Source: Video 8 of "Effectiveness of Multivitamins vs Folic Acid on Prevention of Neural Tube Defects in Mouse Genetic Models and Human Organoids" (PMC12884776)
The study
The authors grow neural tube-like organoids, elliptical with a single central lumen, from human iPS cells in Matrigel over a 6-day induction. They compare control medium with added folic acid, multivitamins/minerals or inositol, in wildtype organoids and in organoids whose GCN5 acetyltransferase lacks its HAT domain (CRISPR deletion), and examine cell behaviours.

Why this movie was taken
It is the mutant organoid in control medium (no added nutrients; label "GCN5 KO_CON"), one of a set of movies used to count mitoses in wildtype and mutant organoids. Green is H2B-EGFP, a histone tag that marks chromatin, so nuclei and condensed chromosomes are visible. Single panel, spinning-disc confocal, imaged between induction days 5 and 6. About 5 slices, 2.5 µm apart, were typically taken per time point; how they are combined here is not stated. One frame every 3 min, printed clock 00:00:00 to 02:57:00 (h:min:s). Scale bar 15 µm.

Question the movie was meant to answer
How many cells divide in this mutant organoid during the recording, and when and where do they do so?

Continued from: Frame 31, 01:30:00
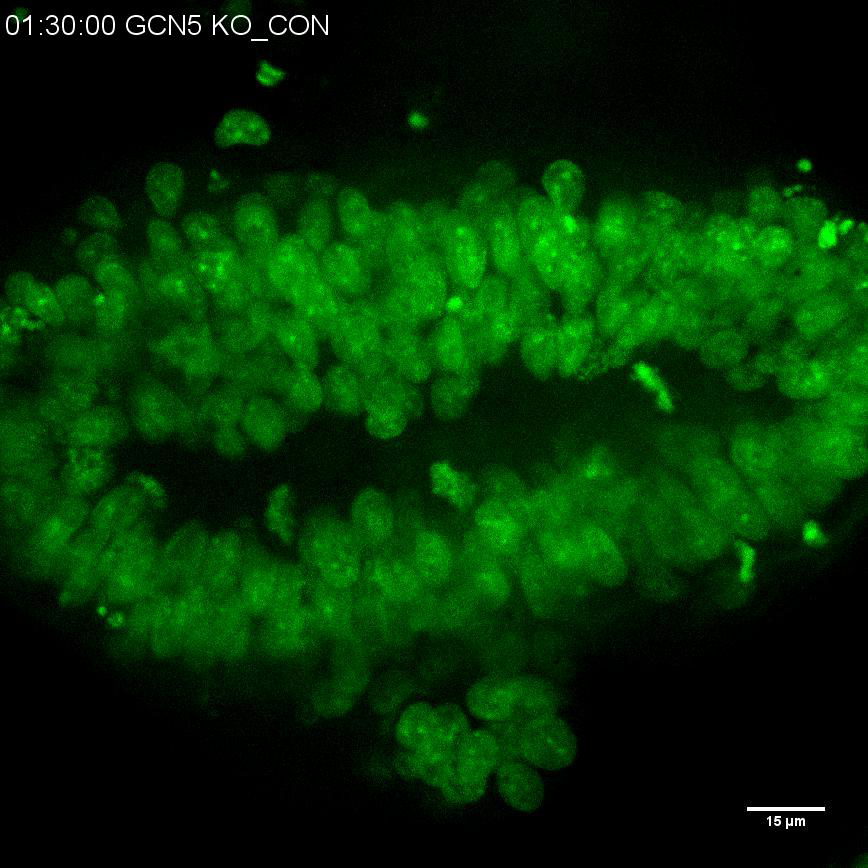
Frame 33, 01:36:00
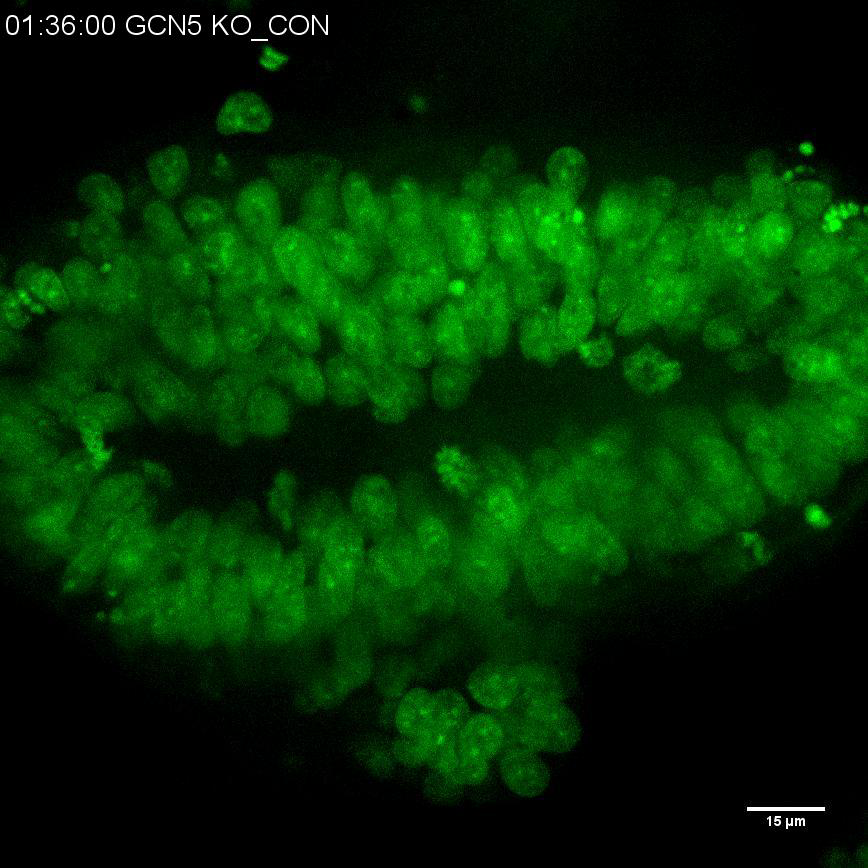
The luminal metaphase cell is probably still orienting its spindle. Its plate turns by about 20° in three minutes, toward the plane of the lumen, then appears at 96 minutes as a ragged ring about 9–11 µm across with a dim centre. Further rotation to a face-on view would explain this, but an earlier ring preceded two separated sets, so early anaphase is also possible. The division plane is not yet predictable.

Beside it, the granular chromatin gathers into a curled cluster, then a small ring about 7 µm wide. This favours prometaphase over fragmentation, although its size keeps fragmentation open. At the far end, the mottled chromatin tightens into a dense, uneven bar, so that candidate is now a probable mitosis near alignment.

On the opposite wall, one cell remains a knobbly rosette and its neighbour a narrow, dimmer bar; neither resolves into two sets. The first has now spent about 21 minutes since its first bar without visible segregation. The presumed apoptotic fragment makes no further net progress toward the lumen.

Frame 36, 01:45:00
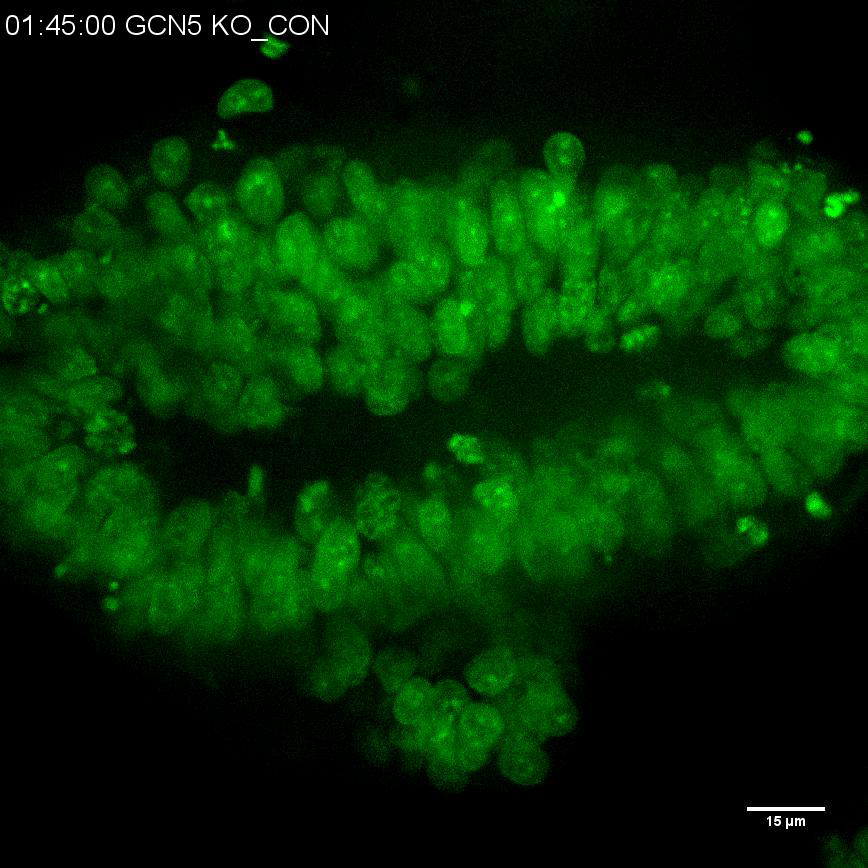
Three luminal progenitors pass through anaphase, on differently oriented spindles. On the recently active wall, the narrow metaphase bar splits by 99 minutes, and its two chromosome sets move from about 8 to 12 µm apart along the lumen by 105, a planar division. One set is already broader, perhaps starting telophase. Beside it, the long-delayed rosette rounds up at 99 and at 102 is two arcs about 6 µm apart, one bright and one dimmer, which are about 8 µm apart by 105. Its 24–27 minutes since first forming a bar therefore ended in division, so any checkpoint hold was released.

On the opposite wall, the ring gives way to two sets, about 6 µm apart at 102 minutes and 11 µm at 105. They separate roughly across the lumen's edge, one toward the wall and a fainter one toward the cavity. The plate's earlier rotation thus led to a steeply oblique division, which could share apical contact unevenly; daughter fates are unknown.

The far-end bar is a full plate at 99, then opens into a knobbly ring, still unseparated. The small curled ring fades without forming a plate, weakening its case for mitosis. Near the planar pair, a smooth nucleus develops coarse chromatin strands, probably prophase.

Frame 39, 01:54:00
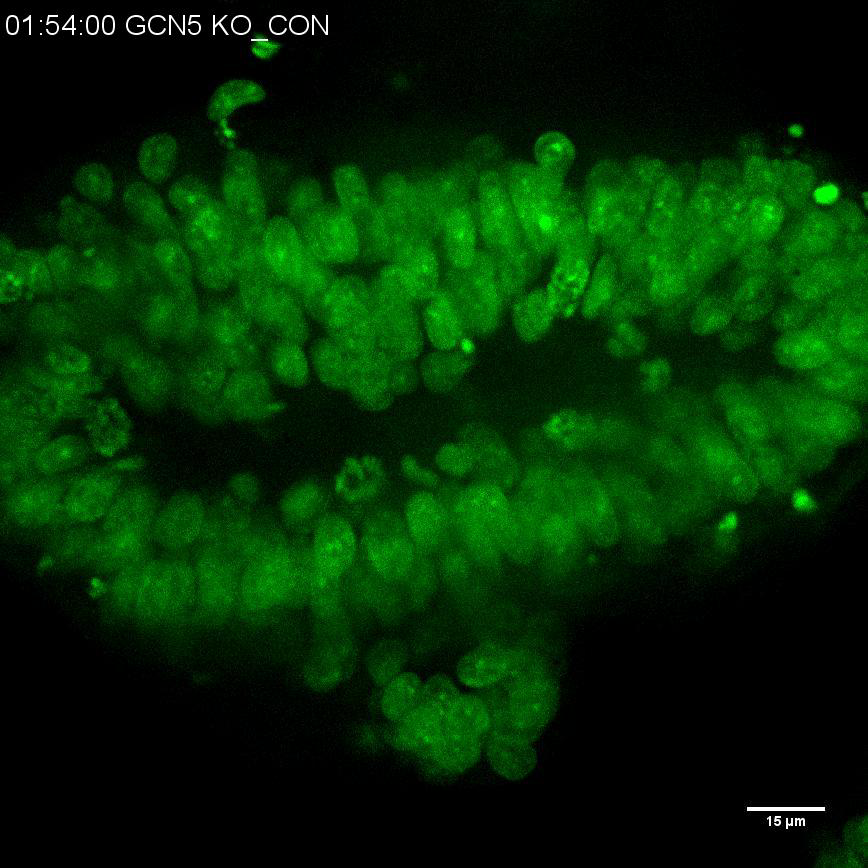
Divisions finish while new progenitors enter mitosis. On the recently active wall, the long-delayed cell is now in telophase: by 111 minutes its two sets are a smooth oval beside a thin curved bar, about 6–8 µm apart along the lumen, with the sisters seen at different tilts. The planar pair softens into smooth bodies, and the oblique pair into dim, lobed ones, as their chromatin decondenses too.

The prophase nucleus is confirmed as mitotic: its strands break into separate clumps by 108 minutes, then form a chromosome ring nearer the lumen, indicating prometaphase. Further along that wall, a coarse cluster appears at 108 and is probably another prometaphase. On the opposite wall, an elongated nucleus coarsens steadily over nine minutes, consistent with prophase as it nears its apical division site.

The far-end ring still shows no segregation. A bright fragment, probably the presumed apoptotic one, moves about 6 µm to the luminal edge by 108 and stays there.

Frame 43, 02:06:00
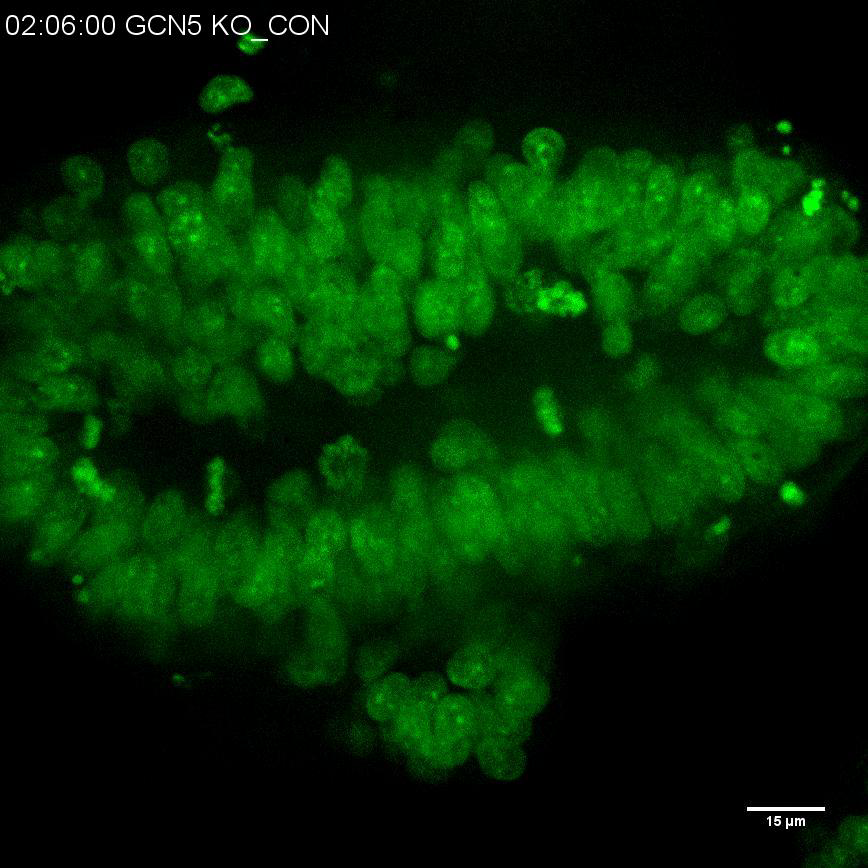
The far-end ring finally segregates its chromosomes, while at least five other apical progenitors align theirs. At 117 minutes the ring breaks into two facing arcs about 9 µm apart, and by 120–126 the deeper arc is a compact bar about 6 µm long, with its fainter sister beside the cavity. The first arc is much shorter than the 9 µm plate this cell showed at 99, as expected for one chromosome set. The sets part between the wall and the cavity, so the spindle was probably steep.

On the recently active wall, the coarse cluster forms a metaphase plate by 117 minutes, looks like a squarish ring at 123, then a single bar again at 126. That reversal favours a rocking plate over anaphase. Nearby, the earlier prometaphase ring stays a rosette without segregating. Further along, scattered chromosomes gather through a rosette into an 11 µm plate in nine minutes, roughly perpendicular to the lumen. Beside the segregated cell, a distinct coarse nucleus condenses into a second bar about 9 µm away, a new mitosis rather than a sister.

The coarsening nucleus opposite condenses, confirming prophase, and reaches the lumen as an uneven bar parallel to its surface. If that angle persists, division would be apicobasal, but plates often turn first. Granular chromatin beside it may be another entry.

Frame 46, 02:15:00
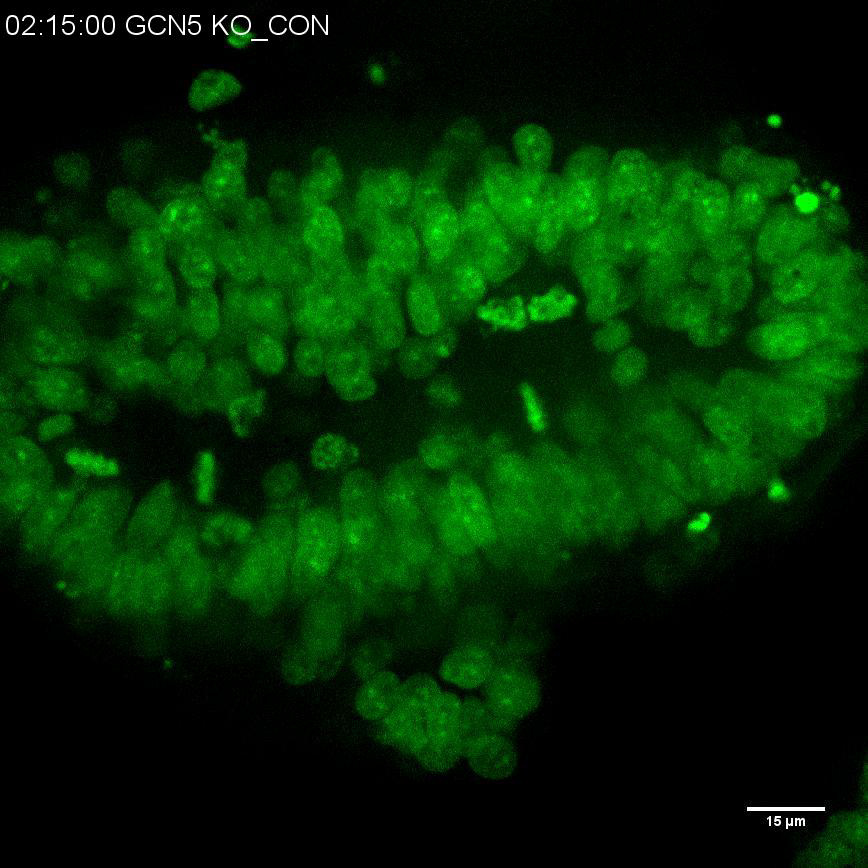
Mitoses are accumulating at alignment, while two earlier cells move past it. At the far end, the upper bar softens at 129 minutes and is a smooth oval by 132–135, with a dim round sister beside the cavity, so that segregated cell is now in telophase. The lower bar becomes a full plate on its own, confirming two separate cells.

On the recently active wall, the rosette contracts from about 10 µm across at 129 minutes to about 8 at 132. At 135 it is a compact mass about 6 µm wide with a smaller body partly hidden at its side, about 5 µm away. This fits anaphase viewed nearly along the spindle, one set in front of the other, although tilt of a single plate remains possible. Both plates on that wall remain bars about 10 µm long. The one that rocked earlier neither widens nor decondenses; 18 minutes after first aligning, it is probably still awaiting checkpoint release.

On the opposite wall, the granular chromatin brightens into a coarse cluster, confirming a second mitotic entry. It abuts the uneven bar, but its separate origin rules against an anaphase pair. The bar's final spindle angle is open. A curved chromatin ring just basal to one plate and a clumped nucleus across the lumen are possible new entries. Two smooth, small nuclei bridging the wall and cavity are probably the oblique pair's daughters.

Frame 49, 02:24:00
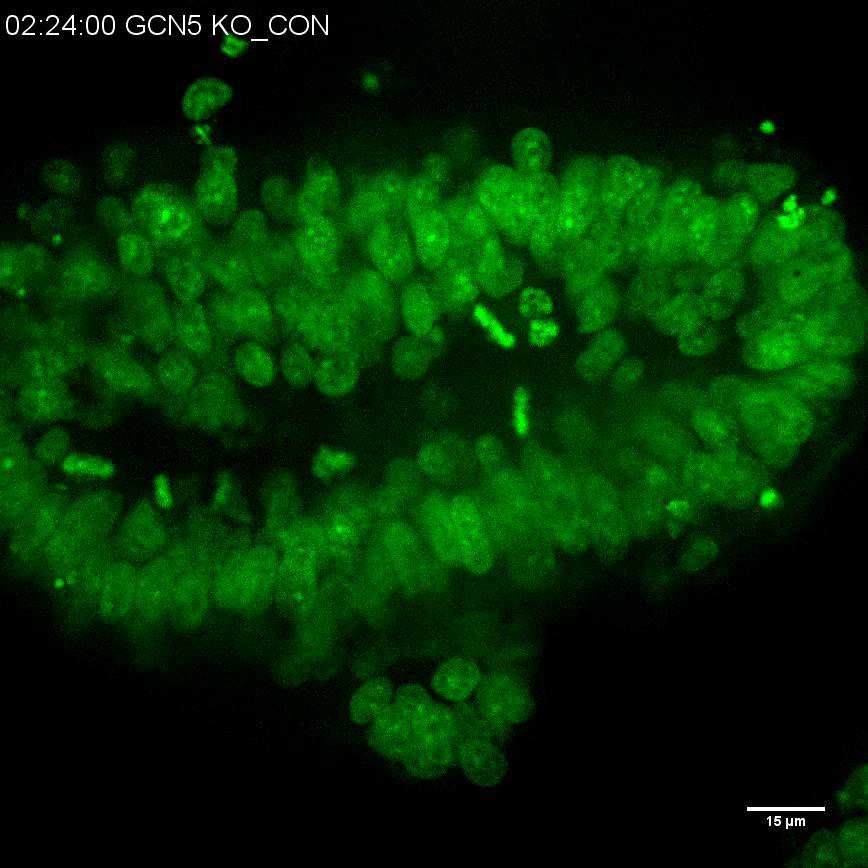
Alignment has given way to anaphase on both walls. On the recently active wall, the metaphase plate nearer the far end looks like a squarish ring at 138 minutes. By 141 it is two parallel bars about 11 µm apart, on either side of its former position, and by 144 they are about 12 µm apart. As in the first division, segregation is fast then nearly complete, and the sets part along the lumen, a planar division. The ring was therefore probably early anaphase. The contracted rosette and its smaller companion body become denser and overlap as one lobed mass by 141–144, still consistent with two sets seen nearly end-on.

On the opposite wall, one of the two abutting mitotic cells turns from a mottled bar into an oval ring, then by 144 into two clumps about 6 µm apart, one nearer the lumen. Its earlier plate and the two compact bodies make this anaphase on a steep spindle. Its neighbour's ragged cluster straightens into an oblique plate, confirming metaphase.

The other two plates, including the far-end one, persist. The two possible new entries vanish, so neither is supported.

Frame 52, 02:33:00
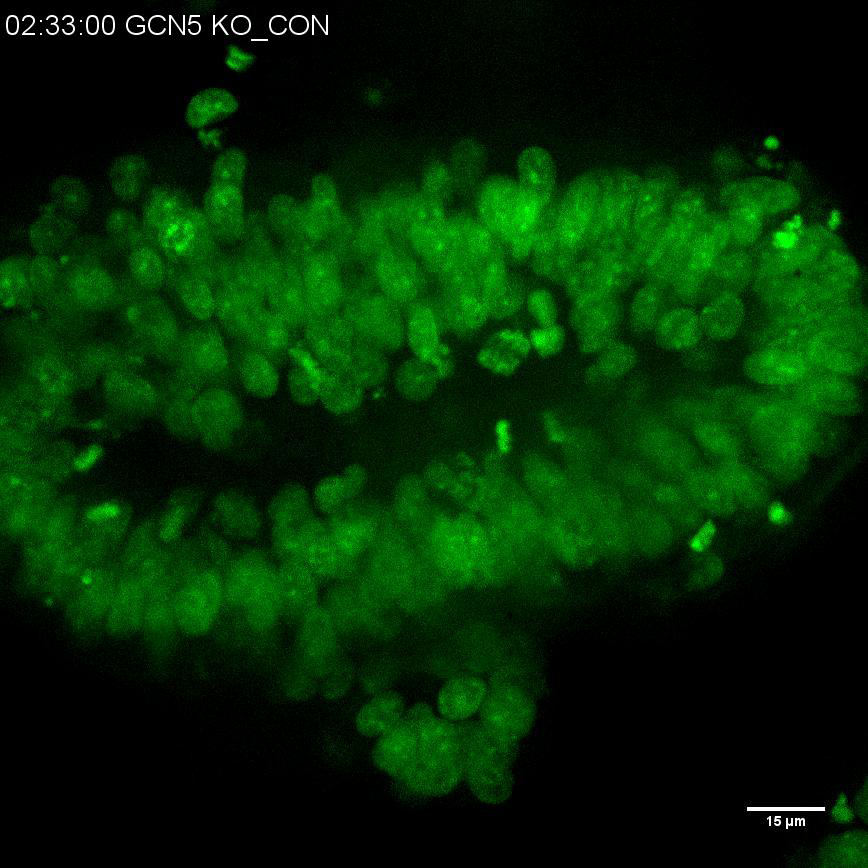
Segregation now dominates: two plates that had been waiting at alignment enter anaphase within about three minutes of each other. The far-end plate is two bars by 147 minutes, about 5 µm apart, then roughly 10–11 µm apart by 150–153. This is the second division secured at that end, with the sets parting around its curve, so it is probably planar. The remaining plate on the recently active wall widens at 147, splits by 150 and has sets about 10 µm apart along the lumen by 153. Its long alignment therefore ended in division, not arrest.

The former rosette resolves at 147 into two adjacent bodies about 6 µm apart, which smooth by 150–153. These are probably telophase sisters on an axis tilted through the slices, supporting the earlier end-on anaphase. Opposite, the steep pair also softens into ovals. Its neighbour's oblique plate broadens into a dark-centred ring, either early anaphase or plate rotation.

Entry continues: further along that wall, coarse chromatin gathers into a 9 µm bar by 153, a new metaphase. Speckled chromatin on the recently active wall is only a candidate. The compact basal bar arose from a fragmented body, favouring death.

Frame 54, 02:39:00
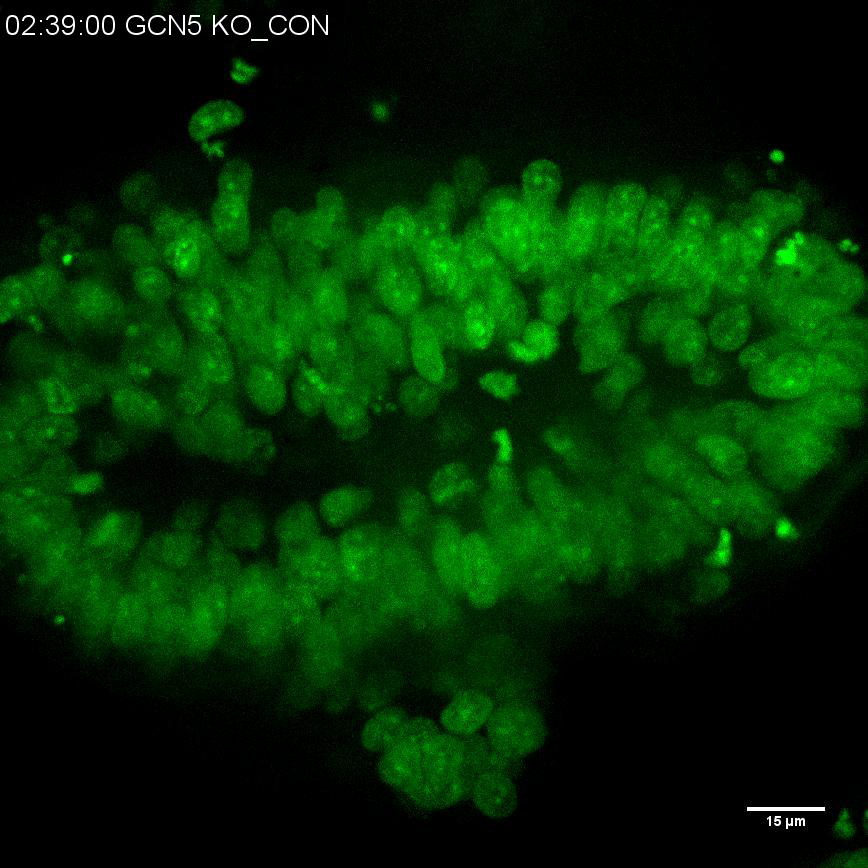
The cell left as a dark-centred ring has now divided, so that ring was probably early anaphase rather than a rotated plate. By 156 minutes it gives way to two compact chromosome sets, one nearer the lumen and one against its neighbour's daughter nucleus. They stay about 8–9 µm apart to 159 minutes, on an axis steeply oblique to the luminal surface. Two adjacent cells on this wall have thus apparently divided steeply, though inheritance of apical contact is not visible.

The two planar pairs proceed toward telophase. The far-end sets broaden and soften about 11 µm apart as chromatin decondenses. On the recently active wall, the sisters are also about 11 µm apart, one fading and the other bent but still dense.

The speckled chromatin on that wall gathers into a coarse cluster, then an oblique band, supporting prometaphase approaching alignment. Opposite, the new metaphase plate becomes dimmer and ragged without separating. Angular, clumped chromatin near the far end is only a possible entry.

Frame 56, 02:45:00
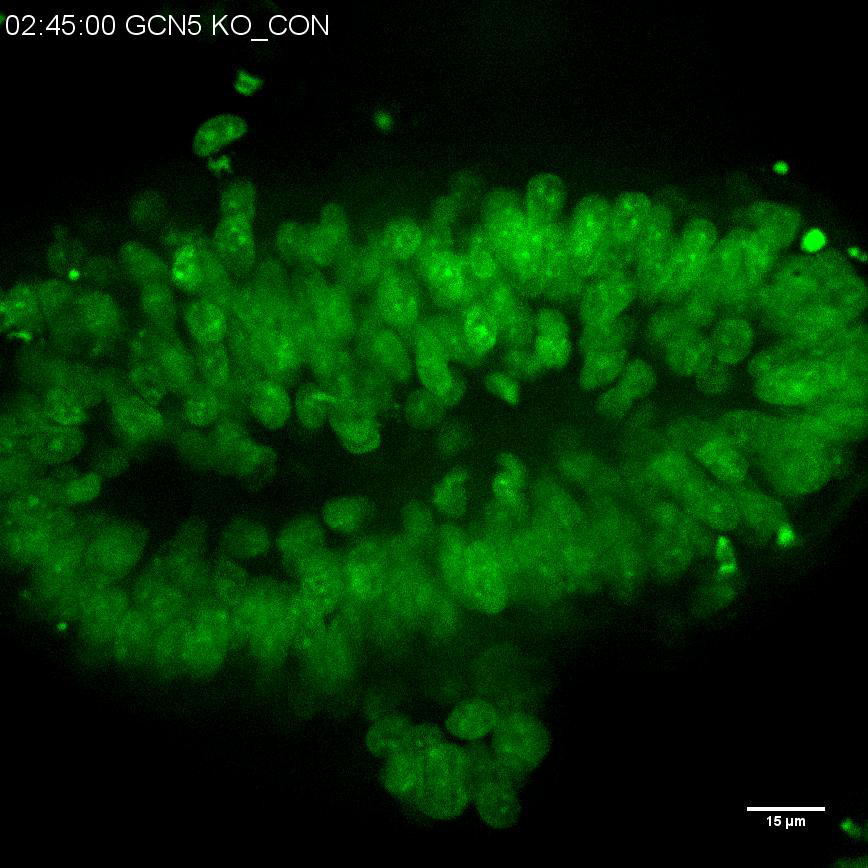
The organoid is completing one wave of divisions while two more cells align their chromosomes. On the recently active wall, the condensing cell draws its chromosomes into a dense oblique bar about 9 µm long at 162 minutes, confirming metaphase. By 165 it is shorter and ragged, which fits tilt or defocus better than anaphase because no second set appears. Opposite, the ragged plate sharpens to a thin bar at 162, so alignment had not been lost, then dims by 165. A curved bright edge appears about 10 µm away, but on a nucleus already present there, so anaphase is unproven.

The steep pair is passing through telophase: the luminal sister goes from lobed to smooth and smaller, and the deeper one broadens. The neighbouring planar sister also widens from its dense bent bar as chromatin decondenses.

The angular chromatin at the far end becomes an ordinary speckled nucleus, so that entry is unsupported. A fragmented basal body looks round and compact by 165, consistent with pyknosis.

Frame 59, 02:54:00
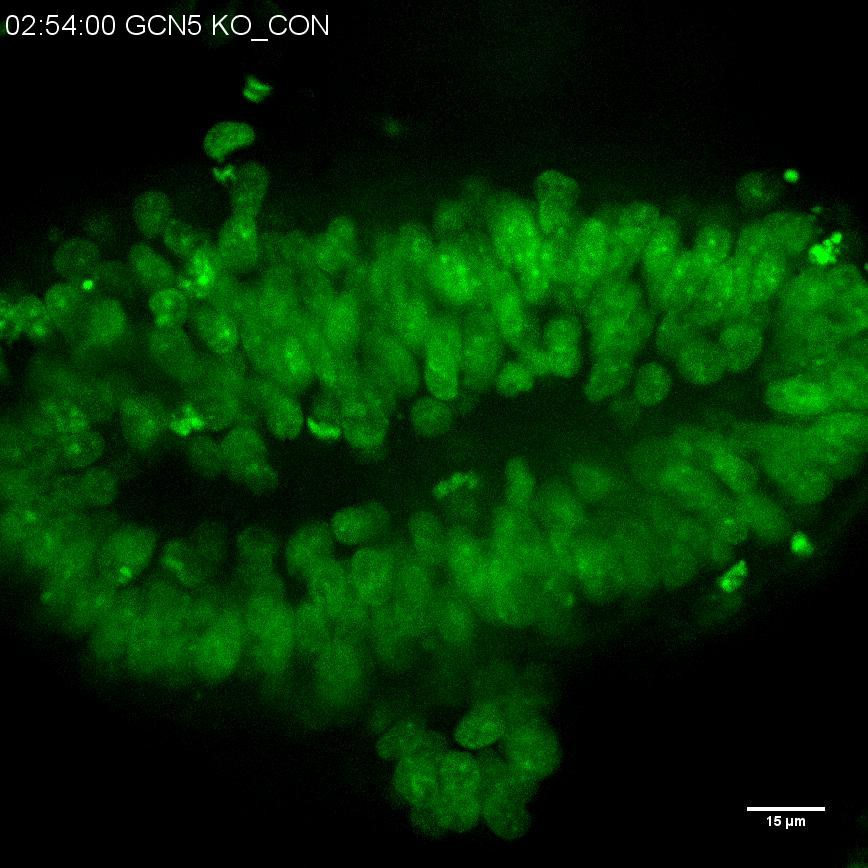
The organoid still has cells in mitosis as the recording nears its end, while recent daughters rebuild their nuclei. On the recently active wall, the metaphase plate swings between 165 and 168 minutes toward the plane of the lumen, then stays a knobbly bar about 8–9 µm long to 174. Its sharp return supports tilt rather than anaphase at 165. If that angle held, division would be steep, but no segregation is seen.

Opposite, the plate is out of view at 168, and at 171 a bright, curved bar appears 4–5 µm closer to the lumen. It is shorter than the plate, about 6.5 µm against 9, and its ends trail away from the lumen. This fits one chromosome set drawn apically in anaphase better than a returning plate, but the sister is not resolved, so division here is only probable. Further along, very bright clumps of unequal size appear beside the lumen at 171–174, trailing smaller granules; fragmentation is at least as likely as prometaphase.

The steep pair's luminal daughter enlarges and rounds, and the planar sister smooths, as chromatin decondenses. The round basal body is fragmented again from 168, so its roundness at 165 was probably a matter of view; cell death remains likelier than mitosis.

